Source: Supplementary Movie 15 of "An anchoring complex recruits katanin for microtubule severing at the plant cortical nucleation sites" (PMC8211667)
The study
The authors image living Arabidopsis thaliana cells, which lack centrosomes, to test what the conserved proteins Msd1 and Wdr8 do where new (daughter) microtubules form on the sides of existing (mother) microtubules at the cell cortex. They compare wild type with mutants lacking these proteins or the microtubule-severing enzyme katanin.

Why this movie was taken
It shows a wdr8 mutant cell, for comparison with a matching wild-type movie. The cell is an interphase cotyledon pavement cell. Magenta is GFP-KTN1, the katanin p60 catalytic subunit, expressed from its native upstream sequences in a ktn1 mutant background; green is mCherry-TUB6 (beta-tubulin 6), labelling microtubules. Single panel, confocal time-lapse, one frame every 2 s, printed clock from -70 s to 310 s; time zero is the nucleation of the daughter microtubule being followed. Arrowheads drawn by the authors mark sites checked for katanin; yellow and white arrows mark daughter microtubule plus and minus ends. Scale bar 2 µm.

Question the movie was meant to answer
In a wdr8 cell, where and when is katanin signal seen relative to a daughter microtubule and its nucleation site, and what does that microtubule do over time?

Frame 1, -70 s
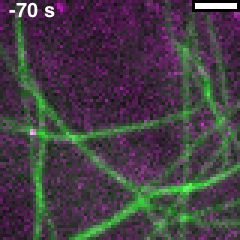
This pavement cell is maintaining an interphase cortical microtubule array without centrosomes, and the daughter microtubule to be followed will not nucleate for another 70 s. In plant cells generally, gamma-tubulin ring complexes dock on the sides of existing microtubules and start daughters there, either as branches or parallel to the mother. The complex caps the daughter's minus end while tubulin adds at the plus end. Katanin, whose p60 subunit KTN1 is the AAA ATPase that pulls tubulin out of the lattice, often then cuts the daughter free at its base; it also severs at crossovers. Msd1 and Wdr8 act at these nucleation sites, so this wdr8 cell tests whether katanin still arrives at a daughter's base, and whether the daughter is released or stays anchored.

At present, mCherry-TUB6 shows a sparse network of crossing microtubules, with the stronger strands probably bundles and several junctions that are potential severing sites. GFP-KTN1 is mostly a dim, speckled signal close to noise, consistent with a largely diffuse cytoplasmic pool. One compact spot sits on a microtubule at or beside a crossover, so katanin can apparently still concentrate on the lattice without Wdr8. A single frame cannot show whether it is cutting there, and no daughter is identifiable yet.

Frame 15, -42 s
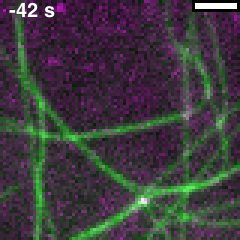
Katanin is coming and going at microtubule junctions in this wdr8 cell, so Wdr8 is not needed for it to gather on the cortical array. The first KTN1 spot fades within about 4 s, and its crossover looks intact, so that visit left no visible cut. Signal then builds from about -52 s where microtubules meet the thick bundle and is compact and strong now. Weaker signal appears where the long transverse microtubule crosses a faint one. A brighter front has been advancing along this transverse strand at roughly 2-3 µm/min and reaches that crossing about now, probably a second plus end growing along a fainter microtubule. Neither KTN1 site shows a break yet.

One curved strand loses more than half of its mCherry-TUB6 over roughly a micrometre between -52 and -46 s, leaving a faint thread to the junction. One microtubule of a small bundle has probably depolymerized there while a neighbour stays. No clear KTN1 spot marks the loss, so a cut starting it is possible but unsupported. None of this identifies a nucleation site, and the followed daughter is still 42 s away.

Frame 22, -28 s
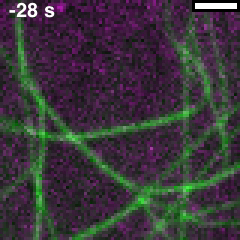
A microtubule in the thick bundle is depolymerizing end to end, and katanin leaves its junction as the shrinking end passes. mCherry-TUB6 drops first at the bundle's outer arm around -40 s, at the KTN1 site around -35 s, and at the far side by -26 s: one front covering about 7 µm in 14 s. Because the loss begins away from the KTN1 spot and sweeps through it, it fits plus-end catastrophe rather than a cut at that junction. A continuous strand remains, so neighbouring microtubules in the bundle survive. KTN1 stays compact through -38 s and is gone by -34 s, probably because part of the lattice it held has disappeared. KTN1 signal just beyond the junction at -34 to -32 s could be enzyme near the retreating end or an unrelated cytoplasmic particle.

Katanin is briefly brighter at the crossover beside the long vertical microtubules (-36 to -34 s), and the signal on the transverse microtubule is gone by -40 s; neither visit leaves a visible break. Elsewhere, a faint oblique microtubule grows about a micrometre to meet a vertical one, and the curved strand seems to be regaining polymer. The followed daughter is still to come.

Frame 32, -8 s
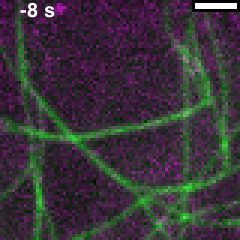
In this wdr8 cell the array is turning over quickly just before nucleation, mostly by end-on depolymerization, with one loss that could follow a katanin cut. A faint oblique microtubule, present from the start between the thick bundle and the curved strand, shrinks from its far end from about -22 s and is almost gone by -14 s. KTN1 sits where its other end joins the bundle (-24 to -22 s), but loss begins at the far end, arguing against a cut there as the trigger. On the opposite side of the array a vertical microtubule is lost from about -16 s; its loss front runs down through the mother's crossover, again starting away from KTN1.

The bundle junction is the better severing candidate. KTN1 is compact there at -18 to -16 s and gone by -14 s. From about -12 s the bundle's outer arm then loses polymer outward from beside that junction, while the other arm is unchanged. Catastrophe of an end resting at the junction would look similar.

Meanwhile the transverse microtubule's bright front reaches the curved strand. By -8 s, KTN1 marks the converging microtubules above, with no visible break. The speckled KTN1 cloud between microtubules, seen from about -14 s, is probably cytoplasmic. No daughter is recognizable yet.

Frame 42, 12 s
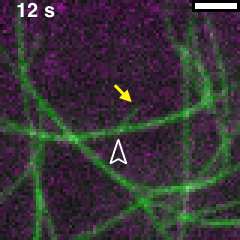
The followed daughter has now nucleated as a branch on the side of the long transverse microtubule, so branching nucleation itself still works in this wdr8 cell. The mother's flank is bare at -2 s. A small mCherry-TUB6 bump appears by 2 s, and the daughter reaches about 1 µm by 12 s, its plus end growing away while its base stays at the mother. Its roughly 40° angle matches gamma-tubulin-dependent branching in other plant cells, and growth near 5 µm/min is normal for a plus end. The lone faint strand is probably a single microtubule.

KTN1 shows no compact spot at the base before or during nucleation. Katanin is available nearby, concentrating from -4 to 2 s where the same mother crosses another microtubule, then leaving with no visible break. Its absence from the base is not yet evidence of a recruitment defect, because katanin normally arrives some time after nucleation.

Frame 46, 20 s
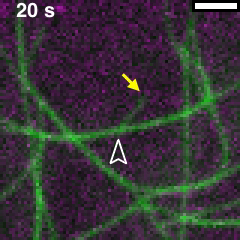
The daughter is elongating steadily from a base that stays on its mother, the expected state before any katanin release. Its plus end adds about 0.7 µm in 8 s, bringing the mCherry-TUB6 strand to nearly 2 µm. That keeps the earlier rate of about 5 µm/min, with no visible pause or shrinkage. The outer part now bends slightly away from the mother, probably because the growing tip is free to change course before it is fully attached to the cortex.

KTN1 forms no lasting spot at the base, and no gap opens there, so the minus end is probably still capped and anchored. At 20 s after nucleation this does not yet separate a recruitment defect from normal delay.

Elsewhere, the outermost vertical strand and a curved segment below it disappear by about 18 s, probably by depolymerization. KTN1 signal near the upper strand is too diffuse to implicate severing.

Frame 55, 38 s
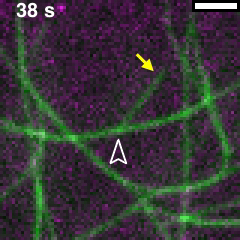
The daughter is still a growing, anchored branch: its plus end adds tubulin while its base stays at the original site on the mother. It gains roughly 1.2–1.5 µm in 18 s and is now about 3 µm long. That is about 4–5 µm/min, close to its earlier rate, with no shrinkage. The bend in its outer part straightens by about 32 s, supporting the idea that the tip was free to swing sideways. Attachment to the cortex may now be holding the shaft straight, but it could also simply be relaxing.

KTN1 still makes no distinct spot at the base, and mCherry-TUB6 remains continuous there, so nothing suggests severing or minus-end release. This is still too early to call a defect: the wild-type daughter in the matching movie has no marked katanin at its base at 38 s either. KTN1 signal does overlap a crossover farther along the mother now, so the enzyme can still reach this microtubule, though no cut is visible.

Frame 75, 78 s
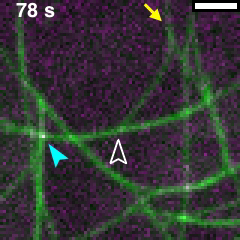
The daughter is behaving like a normal plus end that remains tied to its mother: it keeps growing, meets an existing strand around 58 s and bends to run along it. Shallow-angle meetings commonly end in bundling in plant cells, probably through crosslinkers such as MAP65. It is now roughly 5.5 µm long. Growth stays near 4–5 µm/min until about 64 s and then appears slower, although the overlapping strand blurs the true tip.

KTN1 still forms no lasting spot at the base, where faint signal around 72 s is no stronger than flicker, and the minus end has not moved. Anchoring at 78 s does not yet show impaired release, because the matching wild-type daughter is also still attached at this age.

Katanin itself is competent to bind: a vertical microtubule grows across the same mother by about 70 s, and KTN1 is compact at that new crossover from 76–78 s. A delay of several seconds suggests that katanin responds to the crossover itself. It could sever there, but no break is visible yet.

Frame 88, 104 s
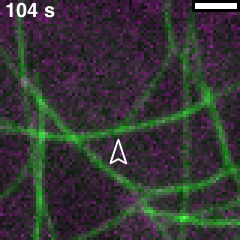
The daughter remains an anchored branch in this wdr8 cell more than 100 s after nucleation. Its shaft still joins the mother at the original site, with no gap, no minus-end movement and no lasting KTN1 spot at the base. In the matching wild-type movie, katanin is first marked at the daughter's base only at about 106 s, so absence here is only now becoming informative, and continued attachment is not yet abnormal. The plus end keeps growing along the strand it joined until its tip leaves the field around 96 s. By the authors' tip marker it gains roughly 0.8 µm in 18 s, about 2.5 µm/min, which supports the slowing suspected earlier, so its later behaviour can only be judged from the base.

KTN1 at the new crossover on the mother stays strong to 82 s, fades through 90 s and is gone by 96 s. Both microtubules still look continuous there at 104 s, so this visit probably ended without a completed cut, although a cut inside a bundle could be hidden. Wdr8 loss clearly leaves katanin able to bind at crossovers.

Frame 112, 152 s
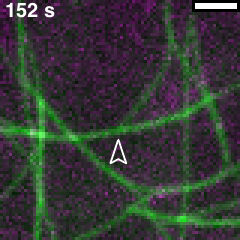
The daughter stays anchored through 152 s, about two and a half minutes after nucleation. Its faint mCherry-TUB6 shaft still reaches the original site on the mother, and KTN1 never builds a lasting spot there. The matching wild-type daughter is also still attached at this age, but katanin has already been sitting at its base for about 45 s. What differs so far is therefore katanin recruitment, not yet release, and this remains one example.

The contrast now lies along a single mother. KTN1 gathers where the mother meets the vertical bundle (126–132 s, then again 146–150 s) and, at 130–138 s, where it meets the oblique strand, only about 2 µm from the silent base. It also builds at the adjacent strand from about 142 s. These are separate visits of several seconds rather than steady occupancy: the oblique site is empty again by about 140 s, and none leaves a visible break. Meanwhile another growing end advances along the outer part of the mother at about 2.5 µm/min and runs into these crossovers, possibly adding binding sites. Katanin therefore reaches this microtubule, probably by recognizing crossovers independently of Wdr8. The diffuse KTN1 between the daughter and the neighbouring strand is probably cytoplasmic.

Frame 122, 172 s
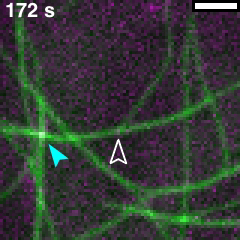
The strand that the daughter had joined now depolymerizes, yet the daughter keeps its course and stays anchored at its base. The loss front sweeps along that strand from its far end at about 152 s, past the mother at about 158 s and along the daughter's outer part by about 166 s. That is several micrometres in some 14 s, fitting plus-end catastrophe. The daughter is left as a single smooth filament, so it no longer needs the strand to hold its path. Attachment to the cortex probably holds it.

At the daughter's base, mCherry-TUB6 still meets the mother, with no retreat of the minus end. Slight KTN1 signal near the base from about 158 s never grows into a stable spot, so weak or very brief binding cannot be excluded.

Katanin is cycling on and off crossovers of the same mother. KTN1 is strong at the vertical bundle and the adjacent strand around 156–164 s, and at the oblique strand around 162–166 s; all have dropped by 168 s with the microtubules still continuous. KTN1 is compact again at the vertical bundle by 172 s. This probably reflects repeated binding without a completed cut, although bundling could hide one. Below, a faint microtubule extends roughly a micrometre from about 162 s, so assembly remains active.

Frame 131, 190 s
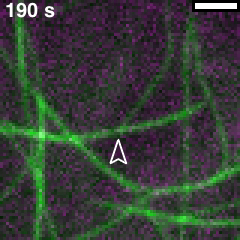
The mother microtubule itself has begun to shrink, while the daughter stays attached to its side just over three minutes after nucleation. The mother's far end reaches out of the field until about 182 s. It then retreats to the crossover with the neighbouring vertical strand by about 186 s and lies just short of it by 190 s. Losing about 2 µm in roughly 8 s fits depolymerization. This is probably the plus end after catastrophe, because branched daughters generally grow toward the mother's plus end. No compact KTN1 spot precedes the loss at that crossover, so severing is not supported, although a cut outside the field cannot be excluded.

At the base, mCherry-TUB6 stays continuous and KTN1 remains within flicker. At the vertical bundle, KTN1 persists and then weakens after about 184 s without a visible break. The retreating end is still about 4 µm from the daughter, so continued shrinkage could remove the daughter's support without any katanin cut.

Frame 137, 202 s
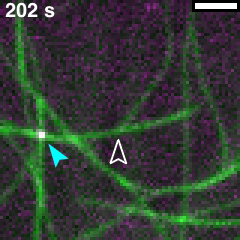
Katanin is now loading heavily onto the crossover of the mother and the vertical bundle, while the daughter's base still attracts none and remains anchored more than 200 s after nucleation. KTN1 there becomes compact again by 194 s, where the authors mark it, and stays concentrated through 202 s as the strongest spot on this mother. Katanin works as an oligomer, so this probably reflects many subunits building up at the crossover, a possible prelude to severing. Both microtubules still look continuous, so no completed cut is visible.

At the daughter's base about 4 µm away, mCherry-TUB6 still joins the mother, with no minus-end retreat.

The mother's far end has almost stopped shrinking: it loses only a few tenths of a micrometre in 12 s, after about 2 µm in the previous 8 s. It has probably paused near the next crossing microtubule, which may help to stabilize it. For now, the daughter keeps its support.

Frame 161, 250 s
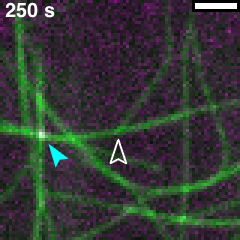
The mother microtubule is rescued, so the anchored daughter keeps its track more than four minutes after nucleation. The mother's shortened end stays paused until about 218 s, then regrows roughly 2 µm, past the neighbouring crossing strand and to the edge of the field by 250 s. That is about 4 µm/min, which supports its identity as the plus end and makes the earlier shrinkage ordinary dynamic instability. Near the daughter's base the mother never breaks, the shaft still joins it, and KTN1 forms no stable spot.

At the vertical-bundle crossover, KTN1 stays compact through about 242 s and is weaker by 250 s, yet both microtubules remain continuous. Prolonged occupancy therefore did not produce a visible cut, though one could be hidden within the bundle. KTN1 also appears briefly at the oblique crossover around 226 s.

Assembly continues nearby: a faint strand emerges beside the oblique bundle by about 242–250 s, probably a new branch, and the lower faint microtubule grows to meet the vertical bundle.

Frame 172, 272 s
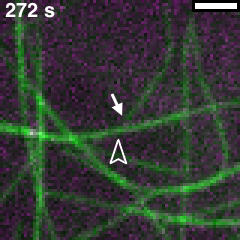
The daughter finally comes off its mother, about 264 s after nucleation, and it does so without visible katanin at its base. Its shaft still meets the mother at 262 s. From 264 s, when the authors begin marking the minus end, that end draws away by about 0.3 µm in 8 s, leaving a faint gap by 272 s. The mother stays continuous. No compact KTN1 spot precedes the release. Wdr8 with Msd1 is known not only to recruit katanin but also to tether the daughter's minus end, and without the complex daughters can dissociate without katanin (PMC10095862). Spontaneous failure of a weakened anchor therefore fits what is seen here. A cut by too little katanin to detect, or between frames, remains possible. In the matching wild-type movie, by contrast, katanin occupies the base for about a minute before the daughter detaches near 170 s.

Katanin is still plentiful about 4 µm away: KTN1 is strong at the vertical-bundle crossover at 254 s, joined from about 260 s by a second spot at the adjacent strand. Both weaken by 272 s without a visible break. The new strand by the oblique bundle grows about 1 µm to reach a vertical microtubule.

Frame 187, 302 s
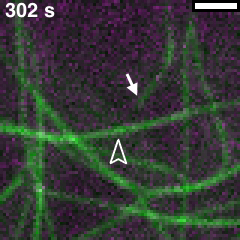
The daughter is now losing its minus end steadily and clear of its mother, as expected once an end is no longer capped. The authors' marker tracks the end back along its own shaft by about 1.1–1.2 µm in 30 s, roughly 2.3 µm/min without a visible pause. The remaining mCherry-TUB6 shaft keeps its path, favouring subunit loss over sliding; with continued plus-end growth this would be treadmilling, but that end is out of view. A short stretch of the outer shaft brightens from about 284 s, probably because a second microtubule is assembling along it. KTN1 forms no stable spot at the old nucleation site, and the mother stays continuous. What stands out in this wdr8 cell is a release without visible katanin.

Katanin is back at the vertical-bundle crossover, compact from about 282 s until 294 s with a brief dip, and gone by 296–298 s. A vertical microtubule there dims at the same time, but the loss starts several micrometres above at about 288 s and reaches the crossover at about 294–296 s. This fits an end shrinking through the crossover rather than a cut at it, and losing one partner of the crossover may be why KTN1 leaves. KTN1 also marks a lower junction from about 290 s.

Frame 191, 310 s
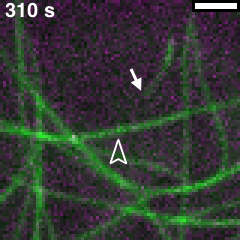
The released daughter keeps losing its minus end, and its far end now seems to be failing too. The authors' marker moves about 0.3 µm in 8 s, near the earlier 2.3 µm/min. Beyond the brighter stretch of its outer shaft, faint mCherry-TUB6 still reaches toward the field edge at 302–304 s but is gone by 306 s, a loss of roughly 1.4 µm. That speed suits plus-end catastrophe. The strand that once ran alongside disappeared around 158–166 s, so the lost piece is probably the daughter's own outer end, and this microtubule is probably shrinking from both ends rather than treadmilling. The brighter stretch may hold a second microtubule, so this is not certain.

KTN1 leaves the lower junction within a few seconds and shows only faint signal at the vertical-bundle crossover, while a compact signal appears at the mother's oblique crossover by 310 s. No break is visible, and the old nucleation site stays empty. In this wdr8 cell, katanin visits crossovers repeatedly yet is never clearly seen at the daughter's base, fitting a role for Wdr8 in recruiting it there, though one daughter cannot establish this.

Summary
Plant cells without centrosomes build their cortical array by nucleating daughters on existing microtubules, typically from gamma-tubulin complexes; katanin then often frees them. In this wdr8 pavement cell, nucleation still works: a daughter branches from the mother's side at about 0–2 s and grows at roughly 4–5 µm/min. It bends along a neighbouring strand from about 58 s, its tip leaves the field around 96 s, and that strand depolymerizes at about 152–166 s without disturbing it. Its base stays attached for more than four minutes without a stable GFP-KTN1 spot. Meanwhile KTN1 repeatedly loads onto crossovers, including several on the same mother (76–84, 126–138, 146–166 and 172–184 s, and most of 194–270 s), without a visible cut. Several losses near KTN1 sites sweep through them from elsewhere, so they look like end shrinkage; a bundle arm lost from -12 s is the best candidate for a cut. The mother shrinks about 2 µm from 182 to 190 s, pauses, then regrows after 218 s, so the daughter keeps its support. At about 264 s the daughter's minus end separates from the intact mother and recedes at about 2.3 µm/min until 310 s, when its outer end is probably shrinking too.

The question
The movie answers this clearly for one daughter, but only partly for Wdr8 function. KTN1 appears at crossovers before and after nucleation (-70, 78, 202 and 310 s), but never as a lasting spot at the daughter's base (12, 104 and 202 s). Slight signal near the base at about 72 s and from 158 s means weak or brief binding cannot be excluded. The daughter grows, stays anchored until about 262 s, then detaches and loses polymer from its minus end (264–310 s). In the matching wild-type movie, katanin is marked at the base from about 106 s and the daughter detaches near 170 s. This fits Wdr8 recruiting katanin to nucleation sites but not to crossovers, as reported for Arabidopsis (PMC10095862). One daughter per genotype cannot show how release time changes.

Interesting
First, the daughter detaches at about 264 s without visible katanin. The Msd1–Wdr8 complex is also known to tether the minus end, and without it daughters can dissociate without katanin (PMC10095862), so a weakened anchor may have let go. Detachment is clear; the mechanism is uncertain. Imaging a labelled gamma-tubulin complex subunit in wdr8 and wdr8 ktn1 cells would show whether the complex leaves and whether release needs katanin.

Second, KTN1 occupies the mother's crossover with the vertical bundle for most of 194–270 s, yet both microtubules look continuous. Binding may not commit katanin to cutting, or a cut may be hidden inside the bundle. When a vertical microtubule there is lost at about 288–296 s, the loss arrives from its far end. I am fairly sure of the occupancy, less of the failure. Faster, higher-resolution imaging and quantified KTN1 dwell times with cutting outcomes would help.

Third, the mother's shrinkage pauses near a crossing microtubule before it regrows. The crossing, or a rescue factor such as CLASP, may stabilize it. With one event, this is a guess. Rescue positions could be mapped against crossovers in wild-type and clasp cells.

